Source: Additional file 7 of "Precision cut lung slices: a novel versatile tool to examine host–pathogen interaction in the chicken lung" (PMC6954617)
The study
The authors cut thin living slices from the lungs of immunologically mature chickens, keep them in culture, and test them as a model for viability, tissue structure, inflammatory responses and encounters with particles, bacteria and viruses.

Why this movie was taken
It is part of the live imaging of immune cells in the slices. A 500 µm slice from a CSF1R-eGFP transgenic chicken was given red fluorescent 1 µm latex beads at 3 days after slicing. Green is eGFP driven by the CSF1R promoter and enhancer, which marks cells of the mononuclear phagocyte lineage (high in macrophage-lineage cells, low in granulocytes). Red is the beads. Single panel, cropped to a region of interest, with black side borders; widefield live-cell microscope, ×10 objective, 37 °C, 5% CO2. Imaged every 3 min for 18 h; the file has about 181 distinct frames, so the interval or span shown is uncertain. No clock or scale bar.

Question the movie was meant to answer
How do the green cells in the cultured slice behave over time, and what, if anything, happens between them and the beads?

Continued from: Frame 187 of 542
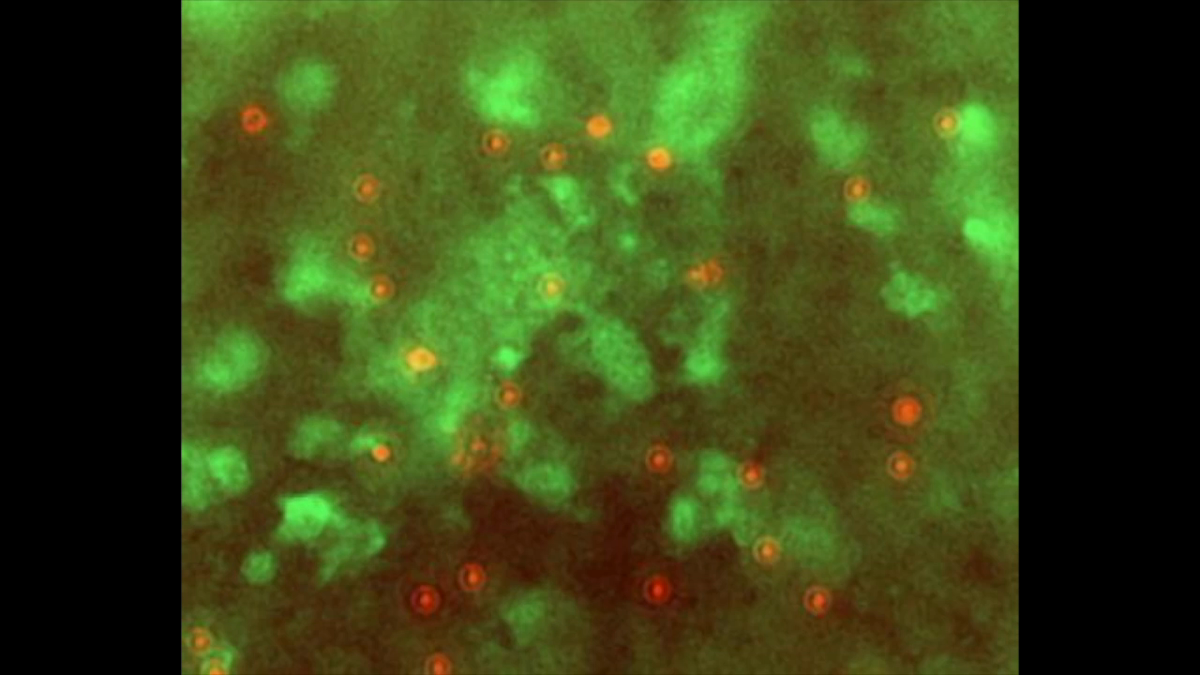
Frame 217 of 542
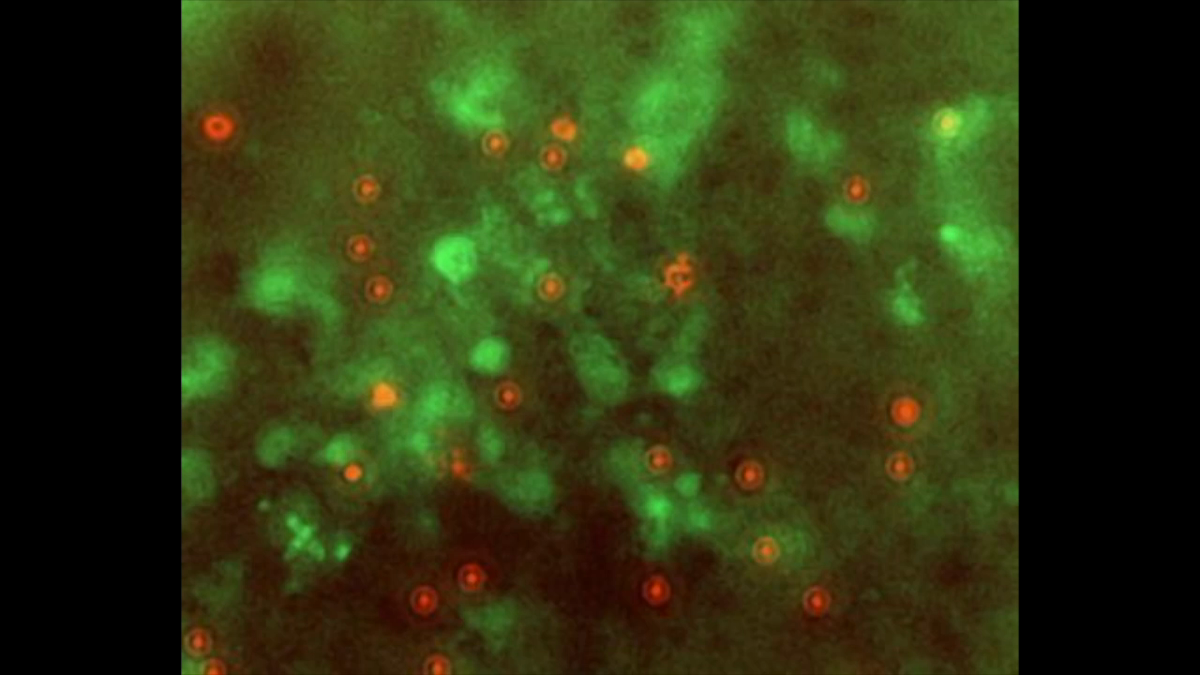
A widely spread phagocyte, or several overlapping ones, in the central cluster appears to let go and round up. The broad granular sheet first breaks into clumps, then contracts abruptly into one polygonal and finally round, bright cell at its far side. Actomyosin contraction after loss of adhesion would concentrate the existing GFP, so the brightness need not mean more expression; a separate cell rising into focus remains possible. The haloed bead that lay under the sheet is left behind, unmoved, so it was never captured. The compact cell below rounds up too.

The cluster's sharper bead leaves the shared creep with a late hop away from the rounding cell, perhaps released or nudged. A bead clump repeatedly changes outline, possibly handled by a weakly labelled cell, tumbling, or blurred by the tissue over it.

Across the gap, one phagocyte throws out arms and retracts them within a few frames. Another, far below the cluster, sends a thin strand that reaches a neighbouring rounded labelled cell, a brief cell-to-cell contact that then breaks and withdraws. The cell ends as small bright spots and branches, reflecting either thin processes or early death.

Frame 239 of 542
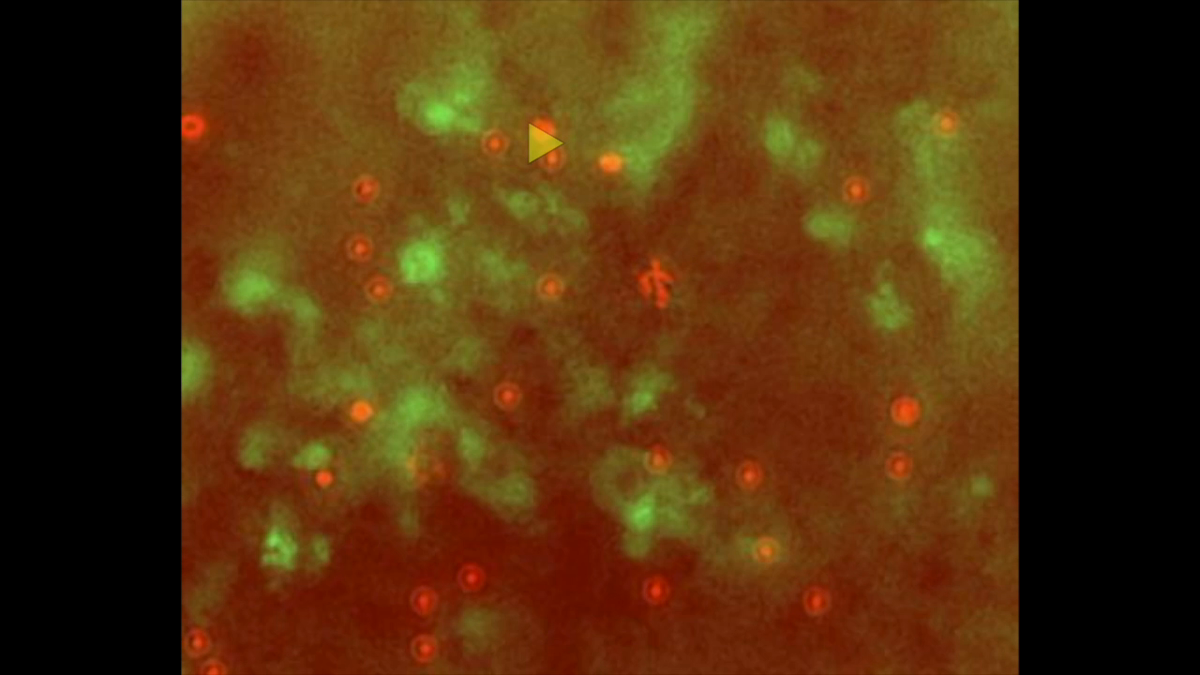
The phagocytes in the central cluster keep remodelling as the slice creeps past the fixed beads, but none clearly captures one. The rounded cell stays bright but its smooth outline becomes scalloped, as if small blebs or ruffles were restarting. Its compact neighbour blurs and nearly vanishes, probably sinking out of focus, although leakage of eGFP from a dying cell is possible. The widefield red haze rises everywhere and lowers contrast, so fading alone is not reporter loss.

Far below the cluster, the bright fragments gather into one lobed body with a small companion, so I now doubt my suggestion of early death. Another phagocyte spreads around a dark, bead-free pocket. Near the far edge, label slides off a haloed bead it had overlapped, so that was not capture.

The cluster's sharper bead makes another early independent hop, while the bead clump opens into a branched shape without visible label. The authors' arrowhead now appears over two beads above the cluster and points toward the bead resting against the larger labelled cell, but no engulfment shows there yet.

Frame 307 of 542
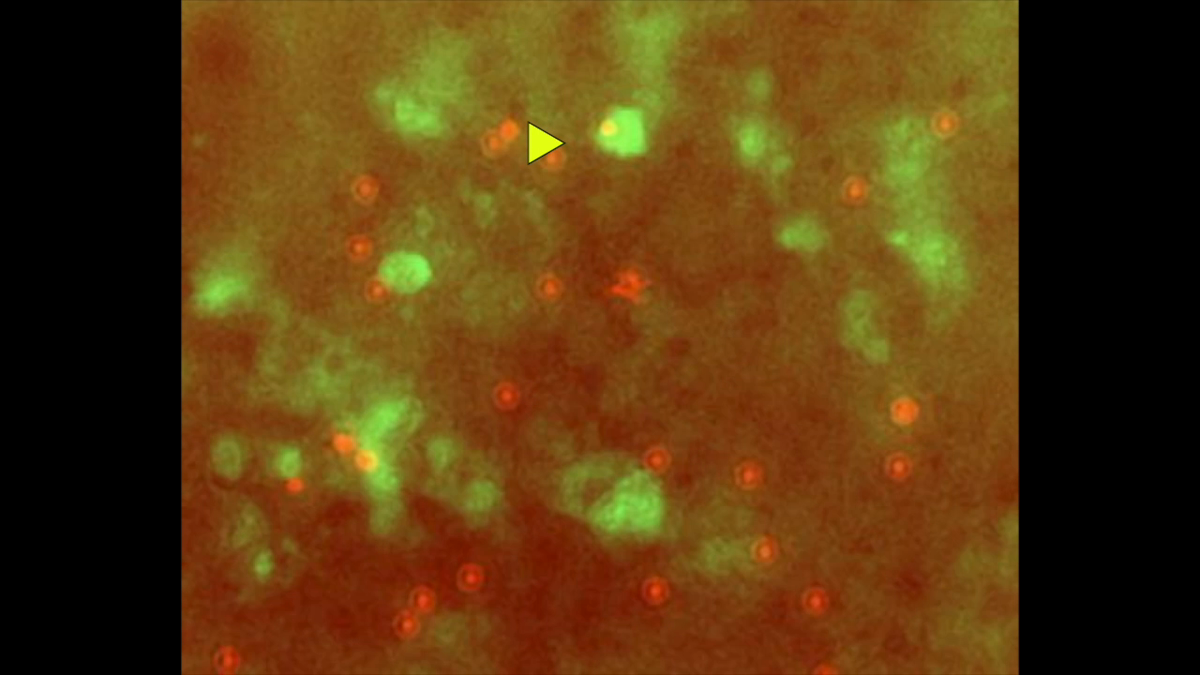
A phagocyte now captures a bead, in the strongest evidence for engulfment so far. The bead under the authors' arrowhead, which had rested against the larger labelled cell, first stays at its tapered lower end. Then, over about three images (roughly 9–18 min), bright label gathers around it and it moves up into the cell, against the tissue creep. Over the following steps the cell draws in its lower body, passes through a ring-like profile with the bead on its rim, then becomes a compact bright body with the bead off-centre inside its outline; a faint column of label stays behind above it. Actin-driven wrapping followed by actomyosin contraction would explain this, with thickening of the cell rather than more expression raising the signal. Widefield overlap still cannot prove closure of a phagosome.

Below the cluster, ragged bead-channel material passes through a ring shape into a compact spot over a narrowing labelled cell, and the cluster's sharper bead hops to its side. The spot gives no more light than one or two beads, so the change is probably refocusing of a bead at this cell, with a second uptake possible.

The rounded cluster cell becomes smoothly oval and meets a haloed bead that does not move.

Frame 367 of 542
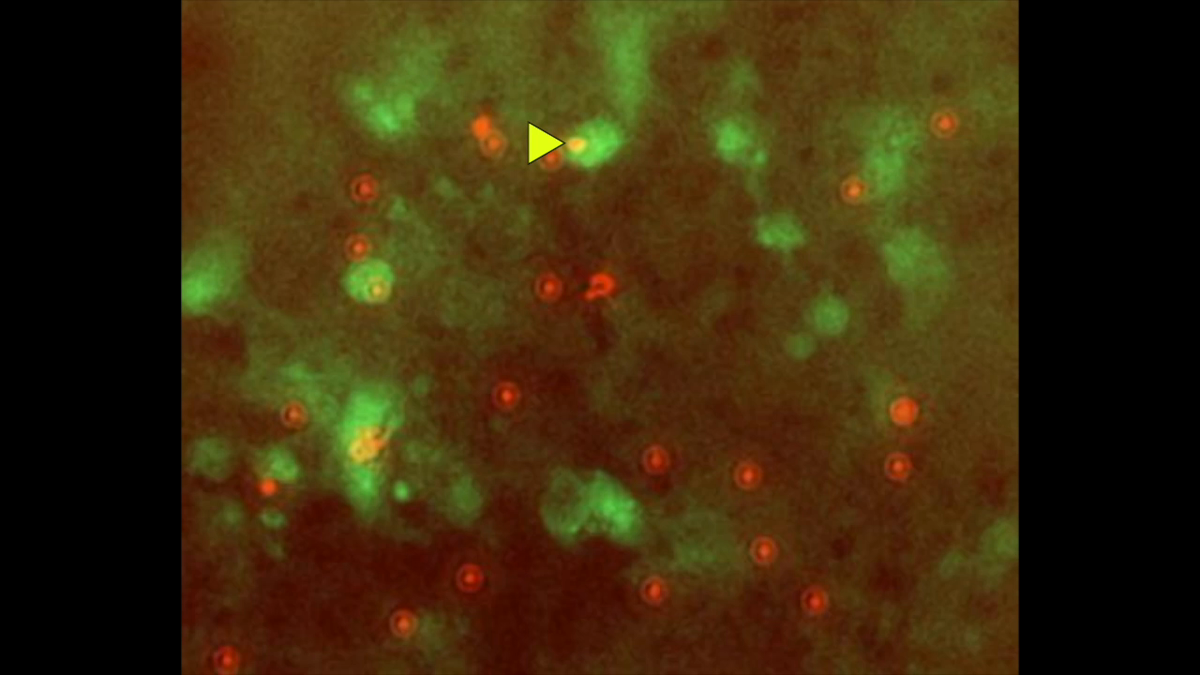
The phagocyte that took in the marked bead is now holding it, which strengthens the case for uptake. Cell and bead move together throughout, downward as well as along the tissue creep, so the creep alone does not explain their path. The bead stays off-centre near the margin while the cell changes from squarish to rounded to oval. An internalised bead displaced by the nucleus would look like this, but so would one gripped at the surface.

Below the cluster, a second capture looks more likely. The cluster's sharper bead parts briefly from the labelled cell, then moves against the creep and joins the bead already there. Both end as one irregular patch over the thickened, bright cell body, probably gathered by actin-driven processes. The patch gives about the light of two single beads, so its ragged outline probably reflects blur through the thick cell rather than many particles.

The rounded cluster cell makes a useful contrast: it slides across a haloed bead that never moves, so full overlap here is not capture.

Across the gap, an elongated phagocyte resolves into a large and a small round body, from rounding, fragmentation or separation of overlapping cells; division is unproven.

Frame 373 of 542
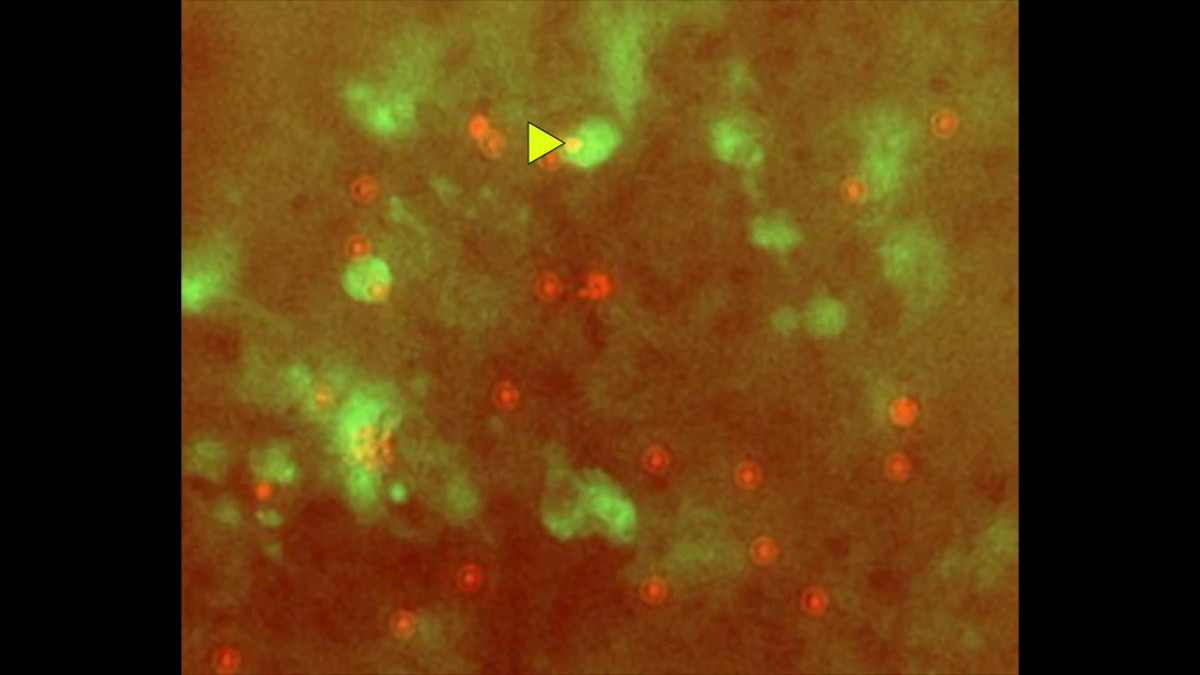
The phagocyte below the cluster is met by a loose bead, but does not clearly recruit it. A haloed bead that has only recently come into view beside the cell shifts at every image, first sideways against the creep toward the cell's shoulder, then up onto a labelled arm, where its halo nearly disappears. Losing the halo means the bead changed depth. Changes of direction at each step suggest a bead still free to drift or hop in the medium, although a brief tug by the arm could look similar.

The bead patch on the cell body loosens into many small spots while staying over label. Its total light stays near that of two single beads, so the spots are more likely two held beads blurred by the cell or by a change of depth than beads being sorted into separate compartments.

The marked bead still creeps with its phagocyte, consistent with retention, though the arrowhead begins to cover it. Across the gap, the small round body swings from below the larger one to its side, so it is a movable, probably separate cell or fragment. The late brightening affects both channels and is not reporter induction.

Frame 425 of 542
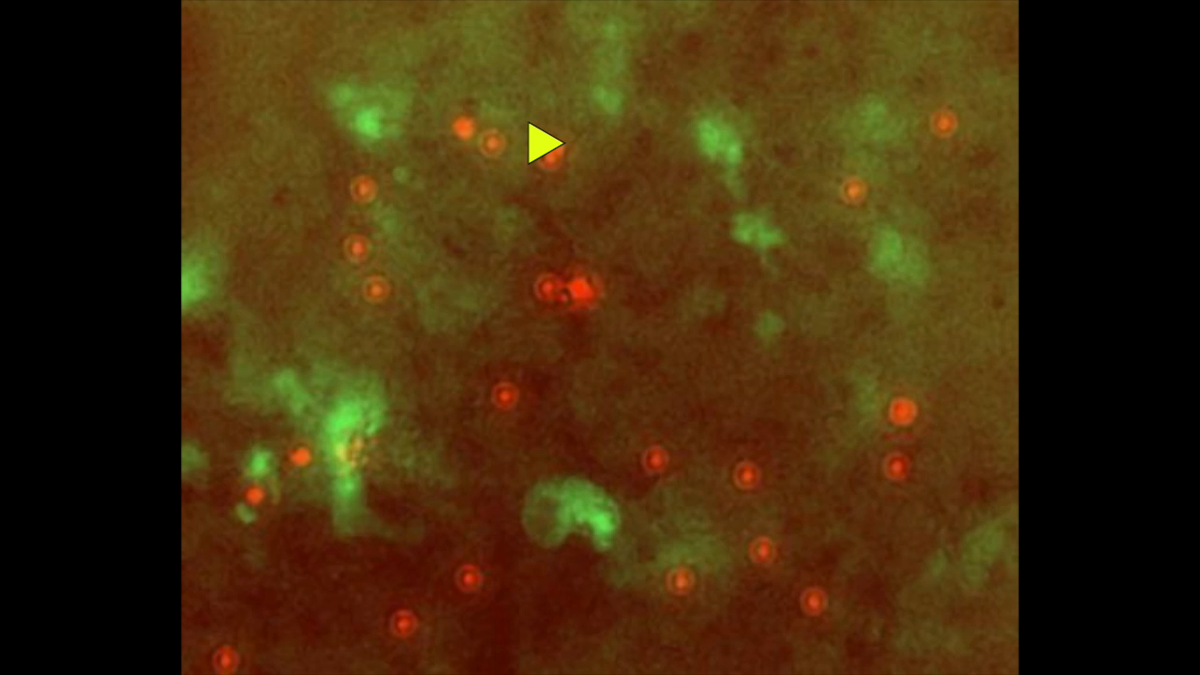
Two rounded phagocytes lose their reporter where they lie, which looks more like membrane rupture than departure. The marked cell creeps on with its bead; then its label falls by about 90% over roughly four images, with a faint lobe spreading outward as it dims. The bead stays at the site, partly hidden by the arrowhead. In mouse macrophages dying by pyroptosis, cytosolic GFP escapes rapidly a few minutes after the membrane becomes permeable (PMC5682879), so this cell probably leaked and left its bead behind; the bead's survival does not tell us whether it was in a phagosome. The round cluster cell fades within two steps without changing outline, leaving the haloed beads at its margin unmoved. Across the gap, the larger round body fades more gradually while its small partner persists, so defocus may contribute there.

Below the cluster, the phagocyte extends a foot-like lower process and keeps fine bead material over its body. But the loose bead near its arm moves away and is lost from view, and one of its two held beads emerges at the cell's lower edge, then shifts outside it. At least that bead was probably held only loosely at the surface. Far from it, a long-fixed haloed bead hops twice.

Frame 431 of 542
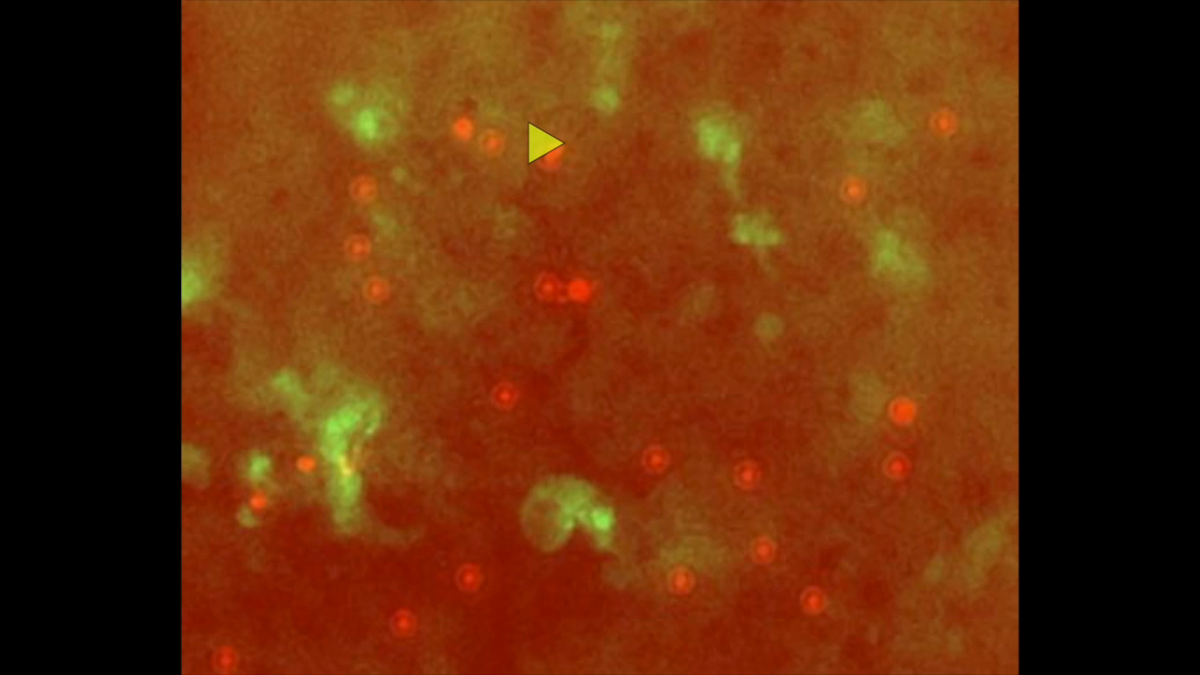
The phagocyte below the cluster is still holding bead material rather than letting all of it go. The loose speckle over its body draws into a narrow streak along one side of a slimmer labelled column, while the foot-like process now ends in a faint, curved sideways arm. The speckle gives only about one bead's light, so its change of outline is probably one retained bead turning, refocusing or blurred by a reshaping cell. The retained bead makes firm attachment more likely, but uptake stays unproven.

Beside it, two sharp beads shift by similar small steps, against the slight creep, while the haloed beads stay fixed. The one nearer the phagocyte becomes elongated, suggesting a turning doublet. Shared local fluid movement or an unseen cell could move both, so this is not evidence of recruitment.

Farther away, the arched phagocyte keeps its form around a dark, bead-free pocket, and the unlabelled bead clump compacts. The sudden rise in bead-channel haze lowers contrast, so the paler label does not show reporter loss.

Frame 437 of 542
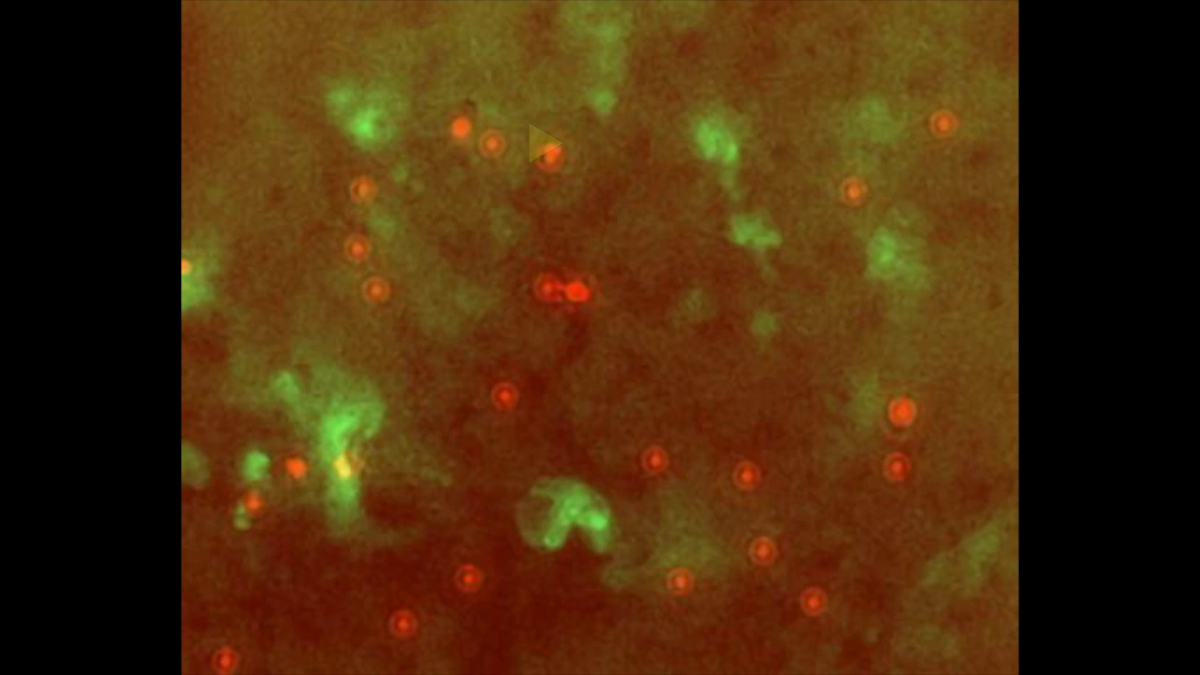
The phagocyte below the cluster keeps hold of its bead. The thin streak over its column shortens in one step into a compact patch with a small spur, then becomes a tight, bright spot at mid-column with only a faint fringe, while the cell body barely shifts. With only about one bead's light there, this is more likely a single bead coming into focus or turning as the cell moves it than a pile being packed together. Transport of an internalised bead toward the cell centre remains possible, so retention is better supported than uptake.

The sharp bead beside it instead steps away, farther than the tissue creep, confirming that proximity to this cell does not mean recruitment.

The arched phagocyte extends a bright inner lobe along its dark pocket without touching a bead, so probing continues. At the field edge, a bead comes into view over a labelled cell and stays there, another candidate attachment whose arrival was not seen. Bead-channel haze falls as contrast improves, so the greener label does not show reporter induction.

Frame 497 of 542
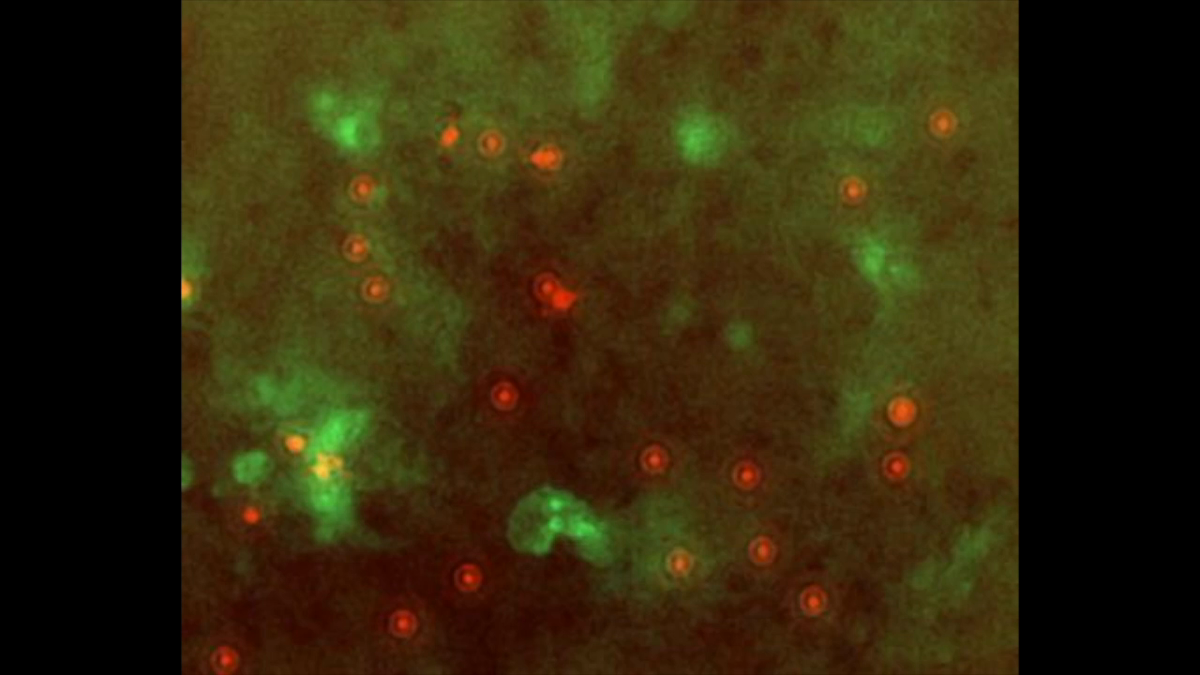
The phagocyte below the cluster now contacts the neighbouring sharp bead, so my last note dismissed recruitment too firmly. That bead moves against the tissue creep to the cell's edge, then touches the bead held over its column, and the two become one patch. They separate again, leaving one bead at the cell's shoulder while the other, alternately sharp and ragged, stays over the body. Repeated actin-driven gripping without firm uptake fits best, although overlap and depth changes could mimic the merging.

With the arrowhead gone, a bead is visible where the marked cell lost its label, overlying a fixed haloed bead and slowly sliding off it along the tissue creep. It is probably the marked bead, outlasting its cell, and no labelled cell has picked it up.

Farther off, the haloed bead that hopped earlier jumps once more toward the middle of a faint labelled patch, then stays. Its persistent halo suggests it remains at its original depth. Across the gap, one phagocyte stretches a tail toward its angular neighbour; then, in one step, the neighbour vanishes and a blurred, rounded body remains. Retraction, detachment or lysis could explain this; fusion is unproven. The arched cell keeps its bead-free pocket.

